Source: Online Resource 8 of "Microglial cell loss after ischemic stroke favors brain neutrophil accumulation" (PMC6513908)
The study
The authors use mice with permanent occlusion of the middle cerebral artery, human stroke brain tissue and cell cultures to examine how microglia, the brain's resident immune cells, and neutrophils relate to each other.

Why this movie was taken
It is part of the in vitro work, in which both cell types can be followed live. Microglia from adult DsRed mice (red) were cultured for 7 days; fresh mouse bone marrow neutrophils stained with CMFDA (CellTracker Green, green) were then added. No drug treatment is stated. It is a single-panel Imaris 3D reconstruction of confocal time-lapse (63x, 3-4 z sections, one image every 4 min). Rendering differs between the first frame (translucent) and the last (solid surfaces). The caption gives 14 h in total; the printed clock runs from 0 to about 10 h 18 min in the usable frames. The printed scale bar changes (30 µm first, 20 µm last), so the view changes. The orange-to-white bar at lower right is not explained.

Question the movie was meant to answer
How do microglia and neutrophils behave towards each other when cultured together, and what becomes of each over time?

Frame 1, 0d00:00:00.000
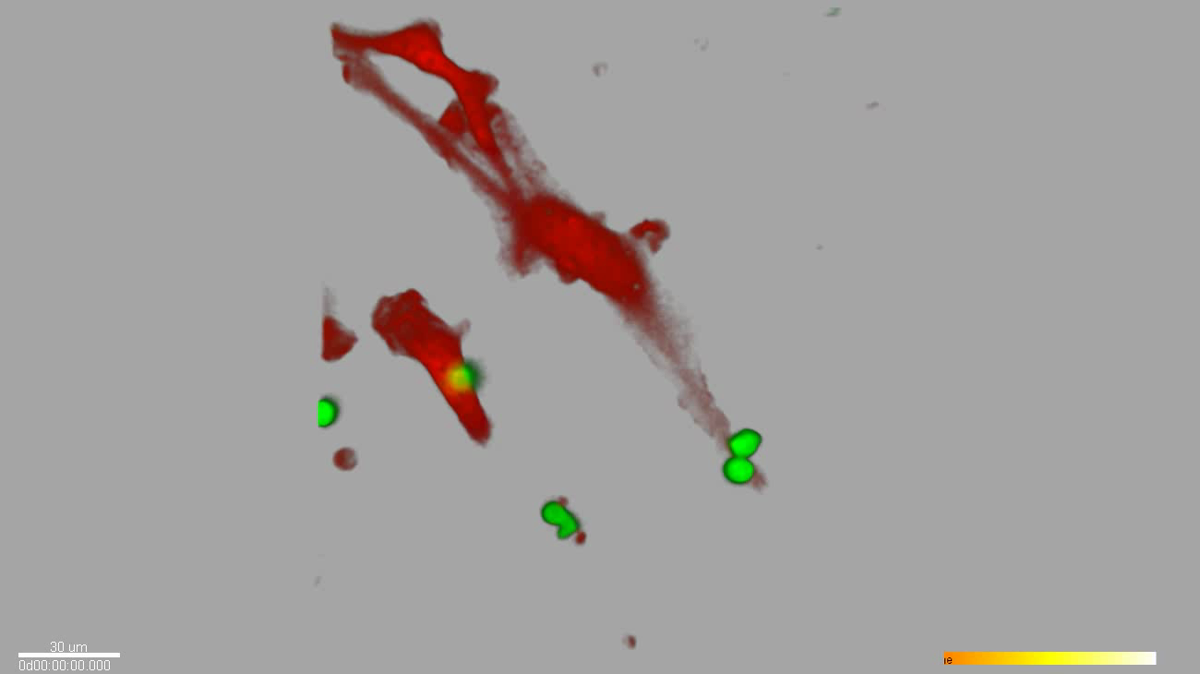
Two innate immune cells that the blood-brain barrier normally keeps apart have been put in one dish. Microglia are the brain's resident phagocytes: they probe their surroundings with actin-driven processes and engulf dying cells and debris. Neutrophils are short-lived, fast-crawling blood granulocytes that can enter the brain after stroke, where their proteases and oxidants can injure tissue. The experiment asks whether microglia ignore, contact or engulf them, and whether neutrophils crawl away or die. DsRed fills the microglia, while CMFDA is trapped in neutrophil cytoplasm, so dye enclosed within a microglial body would suggest uptake.

At clock zero, the microglia are adherent and elongated, as is common in culture. The largest sends out a thin process tens of micrometres long, and two touching neutrophils sit on its outer part, with a short DsRed tip showing beyond them. Whether it grew toward them or they settled there cannot be told yet. Another neutrophil overlaps the flank of a shorter microglia; this translucent view with few z sections cannot separate attachment from early engulfment. A third microglia, cut off by the edge of the imaged field, has a neutrophil close by. A fourth site holds a bent neutrophil, perhaps polarised for crawling, beside small DsRed-positive fragments that may be microglial debris. The neutrophils are compact and brightly labelled, with no obvious fragmentation, so most are probably still intact.

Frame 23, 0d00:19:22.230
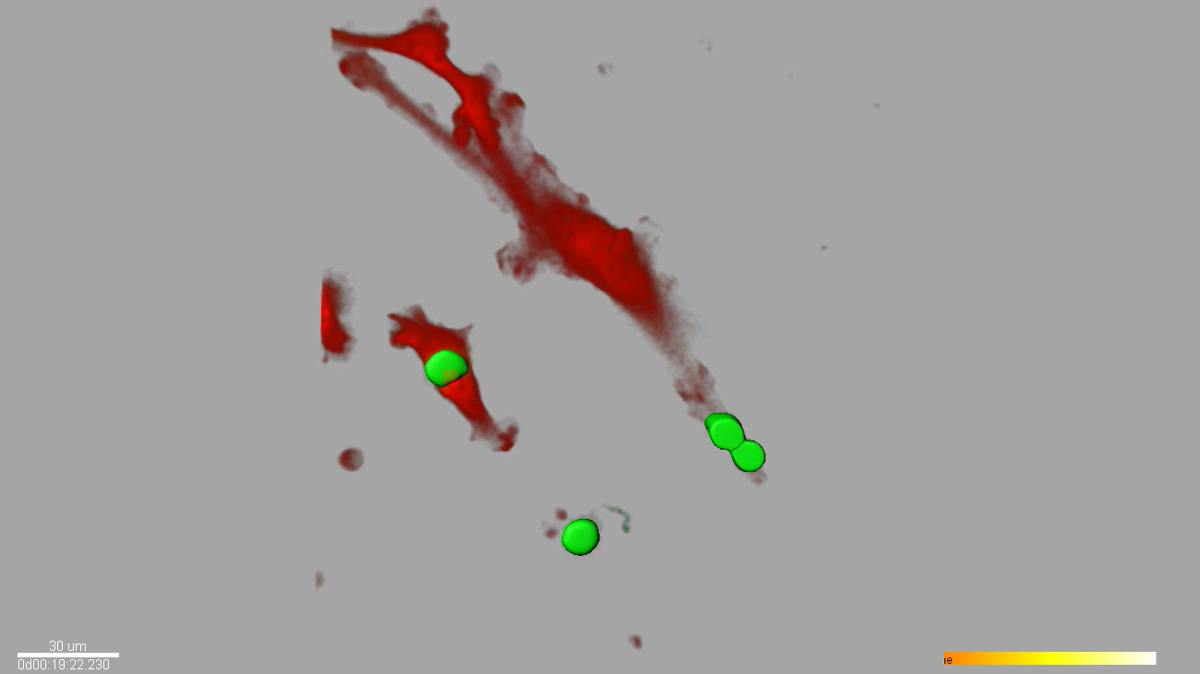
Both cell types are remodelling, but the microglia hold their ground while the neutrophils shift around them. The microglia extend and withdraw ruffles within minutes, probably through actin-driven sampling of their surroundings, and the long process keeps the neutrophil pair on its outer part with its own tip just beyond. The upper neutrophil of that pair changes outline repeatedly, so it is probably alive, and the pair swings into line with the process.

On the shorter microglia, the attached neutrophil passes from one flank to the other, then settles over the cell body, where its CMFDA overlaps DsRed more fully. That fits early engulfment, but also crawling over the surface or being carried by it.

The lone bent neutrophil rounds up within five minutes and its CMFDA turns dim and diffuse by about 14 min, beside a thin labelled strand, perhaps shed membrane. A soft halo replaces its sharp outline, so it has probably drifted out of the shallow focal range, although dye loss is possible. The solid neutrophil surfaces are a rendering switch, not renewed brightness or swelling. The neutrophil near the third microglia has left view by crawling: a wider fluorescence view of the same field (Online Resource 9) shows it covering roughly 20 µm and reaching that microglia by 19 min.

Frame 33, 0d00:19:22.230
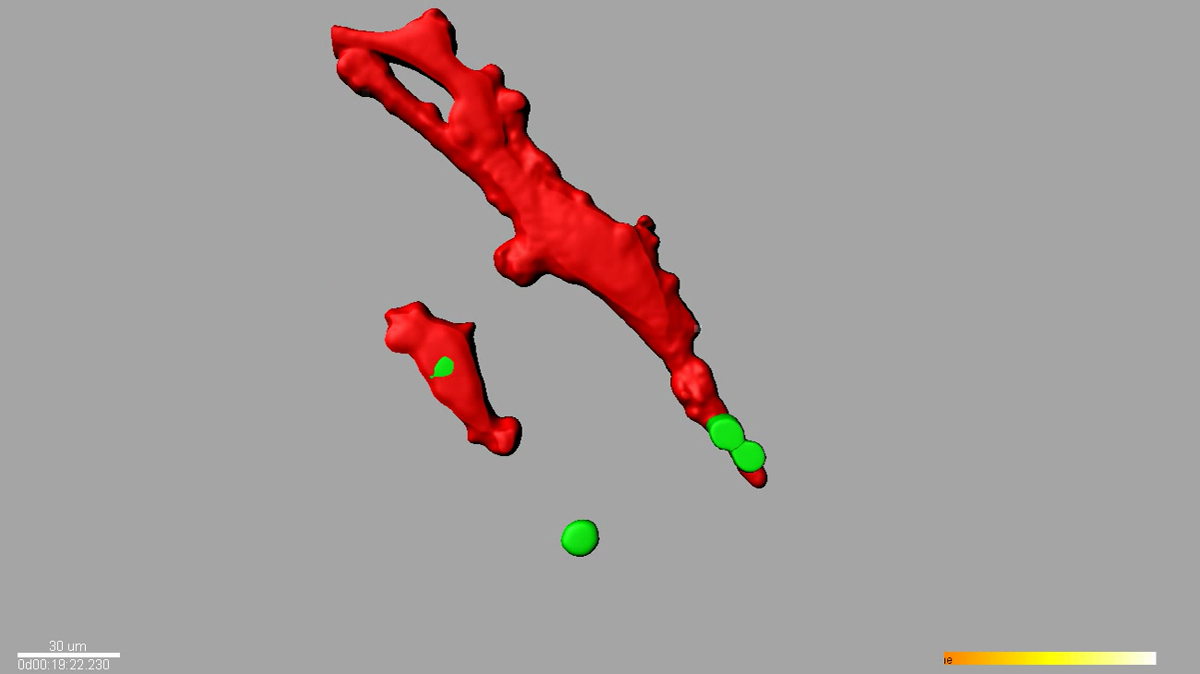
No biological time passes here: the clock holds at 19 min while the microglia are redrawn as solid surfaces, so no cell has moved or swollen. The new view does clarify how the cells are arranged. On the shorter microglia, all but a small patch of the neutrophil now lies within the DsRed surface. This strengthens the case for engulfment over crawling on top, and would suit a phagocytic cup, in which actin pushes membrane around a target until it seals. The exposed patch could be the cup's remaining opening, but surface threshold and axial blur from few z sections could also produce it, so closure is unproven.

The neutrophil pair remains largely exposed, consistent with contact or partial wrapping. DsRed continues on both sides of the pair, so the long process probably runs alongside or beneath both cells. The lone neutrophil is still free. The missing fragments and the third microglia at the edge were left out of the rendering, not cleared.

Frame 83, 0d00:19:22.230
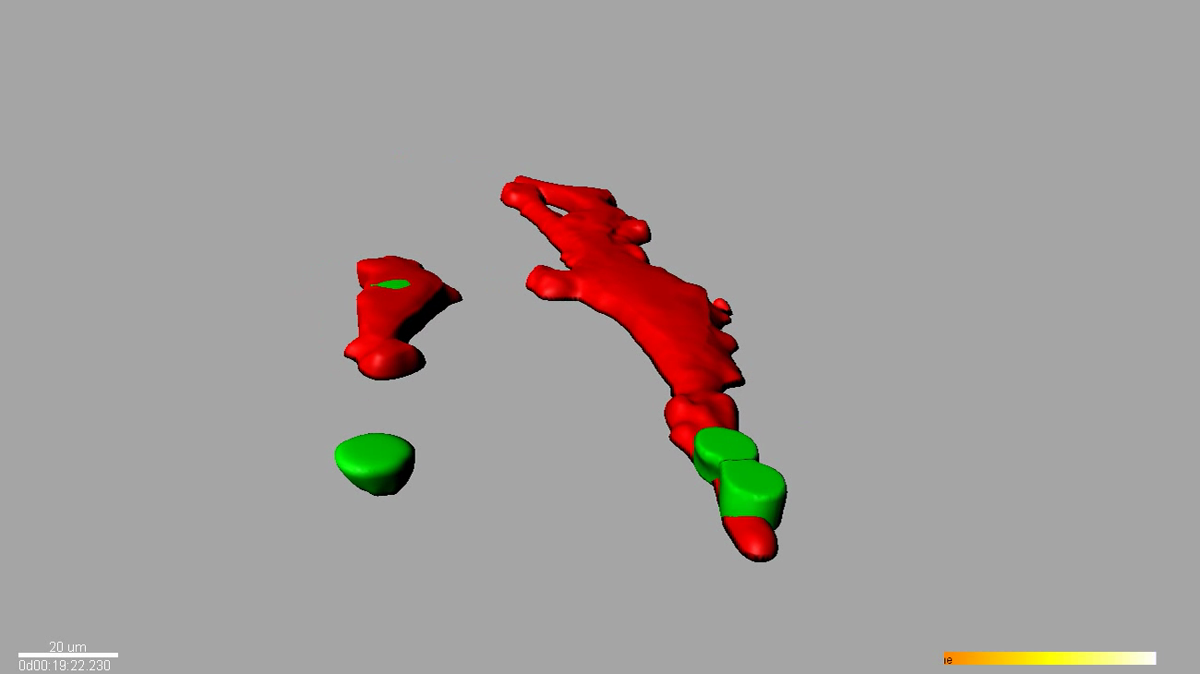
The cells are still paused at 19 min and only the viewpoint tilts, so nothing has crawled or been swallowed, but the oblique view helps separate uptake from attachment. On the shorter microglia, the neutrophil does not stand up as a body perched on the surface. Its exposed patch lies flush with the DsRed, and the rest is hidden inside the outline, which favours a neutrophil that is mostly enclosed.

By contrast, the pair on the long process shows tall, bare sides, with DsRed continuing before and beyond them. These neutrophils are held against the process, not swallowed, probably through adhesion. The lone neutrophil is clear of both microglia.

The neutrophils' flat tops probably mark the limit of the shallow z-stack, not real flattening. This weakens my earlier reading of the patch as a cup opening: it may simply be where the imaged volume cuts through an enclosed neutrophil, so sealing remains undecided.

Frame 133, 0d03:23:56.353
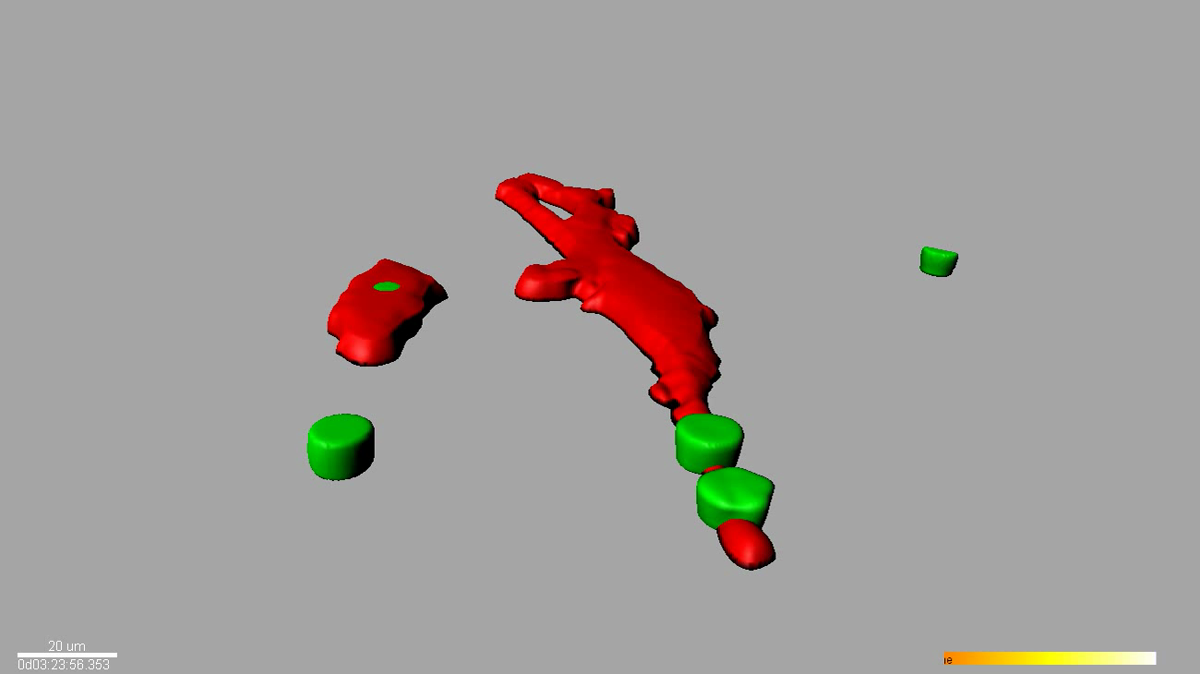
The shorter microglia takes in its neutrophil only after losing it once. From about 1 h 10 min to 2 h 45 min, the neutrophil's side lies bare on the microglial flank, and fluorescence of the same field (Online Resource 9) shows it almost wholly outside the DsRed, so the exposure is real and not a surface threshold. By about 2 h 50 min it is surrounded again, and at 3 h 24 min only a small flush patch remains. Actin-driven membrane advancing and slipping back would explain this; microglia in zebrafish also release targets from failed cups (PMC9674339). In the fluorescence view, the re-enclosed CMFDA body then narrows from about 9 to 6.5 µm, so breakdown or dye loss may have begun. The DsRed lobe that appears separately beside it at 39 min, and later at times joins the shorter cell, is mainly the third microglia reaching across.

The larger microglia keeps its body in place while its process tip spreads and retracts. The two neutrophils on the process push out protrusions, so they are probably alive at first; they shift outward, then back, and end slightly apart with DsRed between them, held but not swallowed. The lone neutrophil rounds up and barely moves, so nearness alone has not triggered capture. A distant CMFDA-labelled body is detected on and off, then steadily after about 2 h 30 min.

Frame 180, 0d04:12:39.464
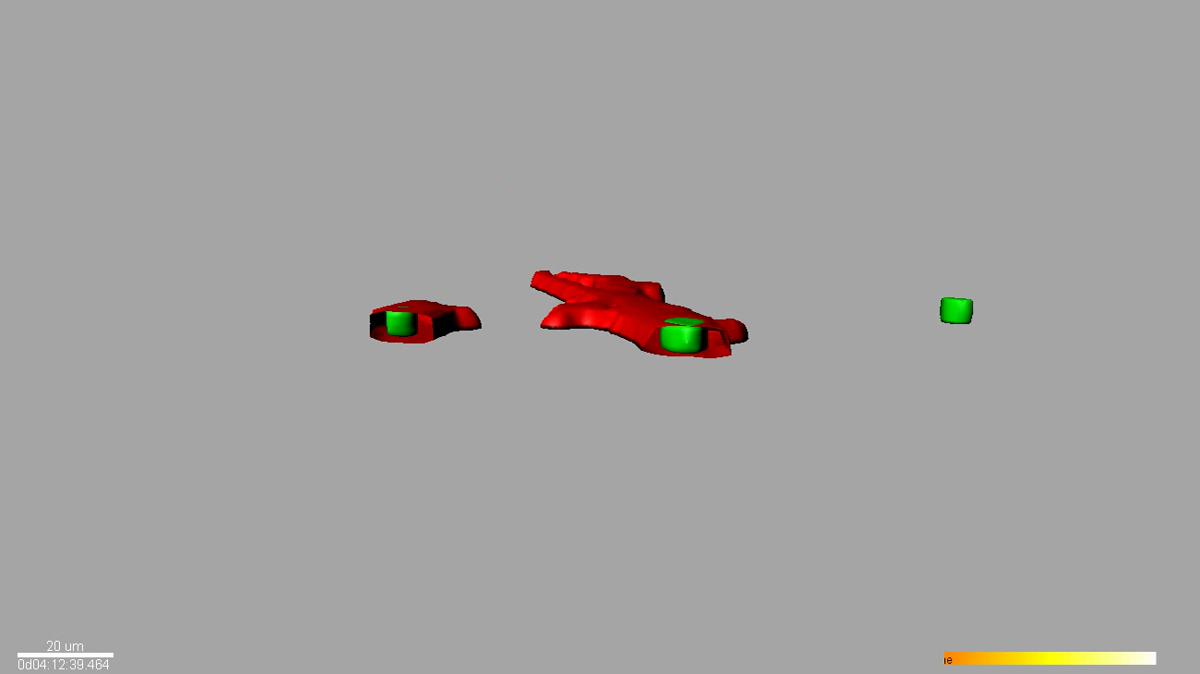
The larger microglia now takes in one of its two tethered neutrophils. Between 3 h 24 min and 4 h 13 min, the upper neutrophil travels up the process, leaving bare DsRed between it and its partner, and meets ruffles at the base of the cell body. It then sinks in until only a flush patch shows. In fluorescence of the same field (Online Resource 9) it covers about 44 µm, near 0.9 µm per minute, slow for a crawling neutrophil, so the microglia is probably hauling it in with its cytoskeleton, though slow crawling is possible. Zebrafish microglia likewise carry caught targets to the cell body (PMC9674339). The partner stays near the tip.

Another neutrophil crawls in, passes within about 30 µm of the process at 3 h 58 min and leaves unpursued. The lone neutrophil's surface becomes notched, and in the fluorescence view it loses most of its CMFDA by about 4 h with no microglia touching it, so it may be dying unaided.

The clock then stops while a cut opens both microglia, exposing a neutrophil within each DsRed outline. This strongly supports internalisation, although the top still meets the imaging limit; the dark gap is the hollow rendering, not a vacuole. The shorter microglia briefly extends a lobe, and its enclosed neutrophil is now clearly the smaller one. The lone and partner neutrophils were cut from view, not cleared.

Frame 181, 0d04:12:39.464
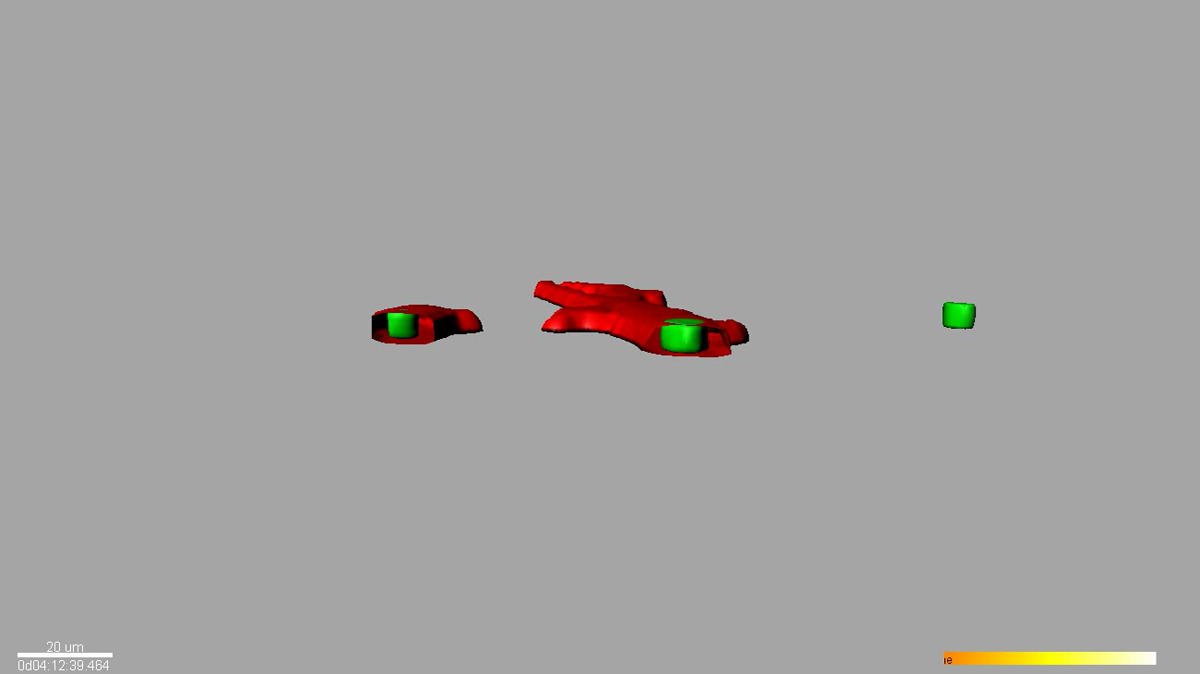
No biological time passes here: the clock stays at 4 h 13 min while the cut microglia are viewed from a lower angle, so neither cell has moved its neutrophil. From this near-side view, DsRed lies beneath and beside both neutrophils, and each body spans most of its microglia's thickness. A neutrophil resting on top would stand above the microglial surface, so this supports internalisation, as a phagosome deep in the cell body would look. Only the upper face stays unresolved, because the flush patches still meet the imaging limit.

Both enclosed neutrophils remain single, compact bodies, so no break-up is visible yet. In other phagocytes, an engulfed cell is degraded after its phagosome fuses with lysosomes, but solid surfaces hide CMFDA intensity, so early digestion or neutrophil death could go undetected. Another CMFDA-labelled body remains free, well away from both microglia, so uptake is limited to neutrophils that were in contact.

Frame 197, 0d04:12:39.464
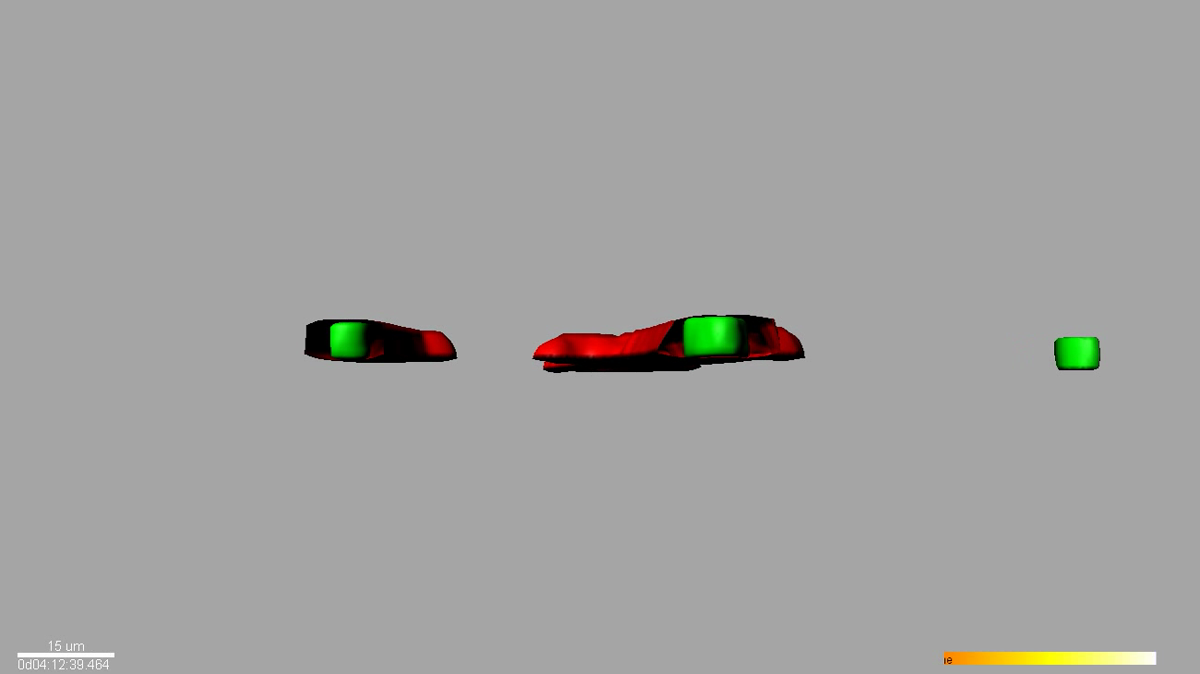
The cells stay paused at 4 h 13 min, so nothing has moved or been digested, but the view swings through side-on to just below the microglia and tests a remaining alternative: that a neutrophil had slipped between microglia and dish. This now looks unlikely, because a thin layer of DsRed lies under each neutrophil and no CMFDA bulges through either underside. In profile, neither neutrophil stands above its host. The larger microglia is thickest around its neutrophil and tapers toward its far end, as if cytoplasm were stretched around bulky cargo, although the nucleus can also thicken this region.

Both neutrophils therefore probably lie in phagosomes within the cell bodies, with sealing on the upper side still unproven. The free CMFDA-labelled body has a similar boxy outline, so the shallow stack probably shapes all three, and the enclosed cells' form cannot reveal compression or digestion.

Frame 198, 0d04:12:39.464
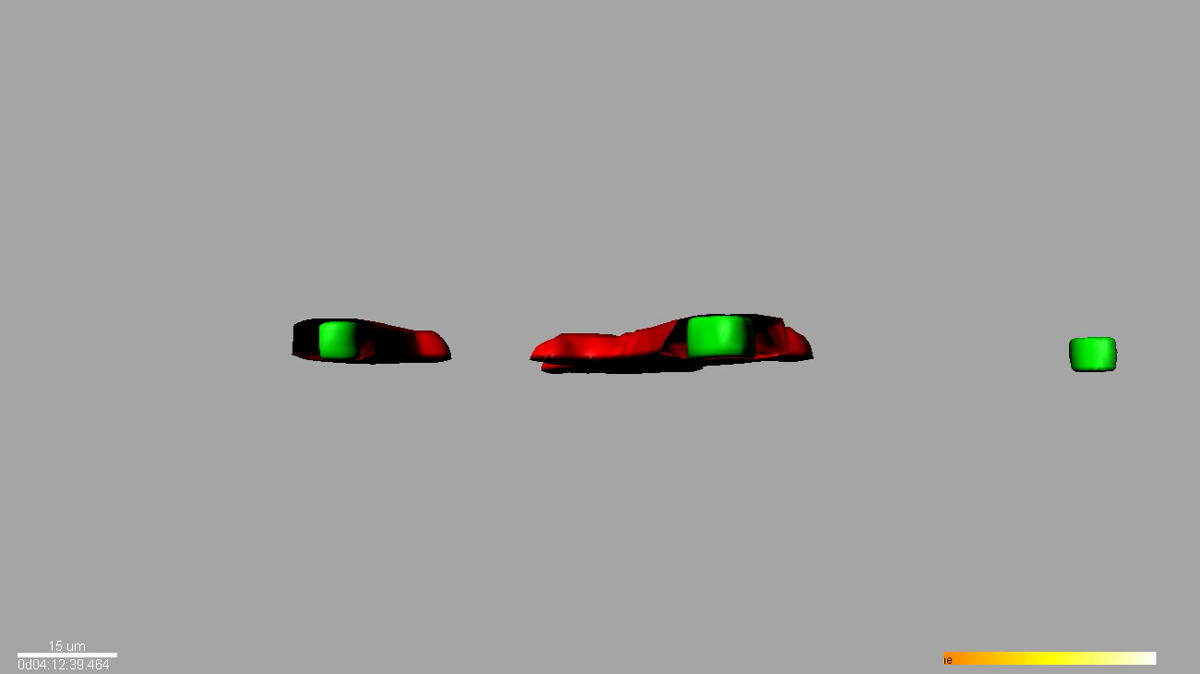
The clock is still stopped at 4 h 13 min and the view barely tilts, so neither microglia has moved, expelled or digested its neutrophil since the last view. The near side-on cut still shows each CMFDA-labelled body inside the profile of its host, with DsRed below it and microglial surface on both sides, which again favours internalisation over perching. A thin rim also runs just above each neutrophil, but it may be the far wall of the opened cell, so it does not prove a sealed roof.

The two meals differ in size. By the scale bar, the larger microglia's neutrophil is about 9 µm across and the free one about 7 µm, both reasonable for whole mouse neutrophils, but the shorter microglia's is only about 5.5 µm. At 19 min that neutrophil was as wide as the lone one, so it has probably shrunk since uptake; fluorescence of the same field (Online Resource 9) shows its CMFDA body narrowing from about 9 µm at 2 h 50 min to 4 to 5 µm now. Digestion or condensation would explain this, but fading dye would also pull the surface inward. The larger microglia has only just taken in its whole cell.

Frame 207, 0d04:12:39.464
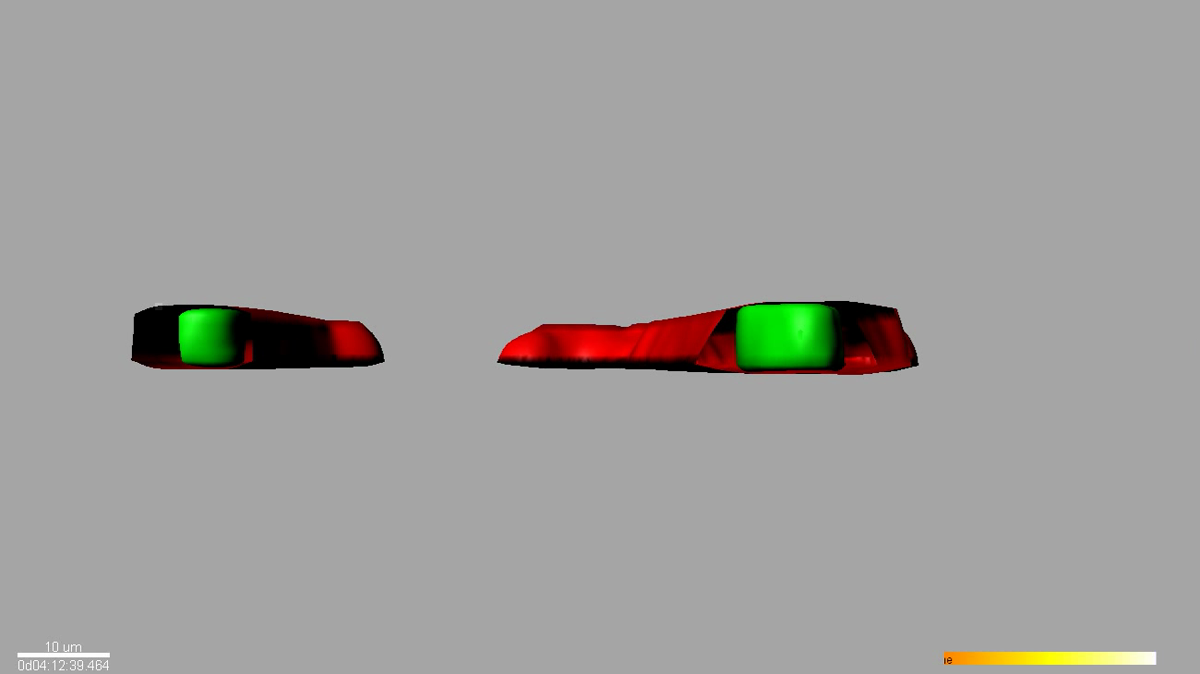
The clock remains at 4 h 13 min, so neither microglia has moved, sealed or digested its neutrophil since the last view. The closer, almost level view shows how large these meals are. Each enclosed neutrophil fills nearly the full depth of its host at that point, about 6 to 7 µm of a 7 to 8 µm profile, leaving only a thin DsRed floor. The larger microglia thins to roughly half that depth at its far end.

On this nearer scale, the larger microglia's neutrophil measures about 11 µm across and the other about 6 µm. Perspective inflates both, but the nearly twofold difference holds. The broader one still fits a freshly taken whole cell, perhaps spread or squeezed, while the smaller one, enclosed for longer, has probably condensed, been partly digested or lost dye.

A short DsRed ridge stands beside the smaller neutrophil, perhaps part of the cytoplasmic wall around its phagosome, or just a fold in the rendered surface. The free CMFDA-labelled body has left the view through magnification, not by crawling.

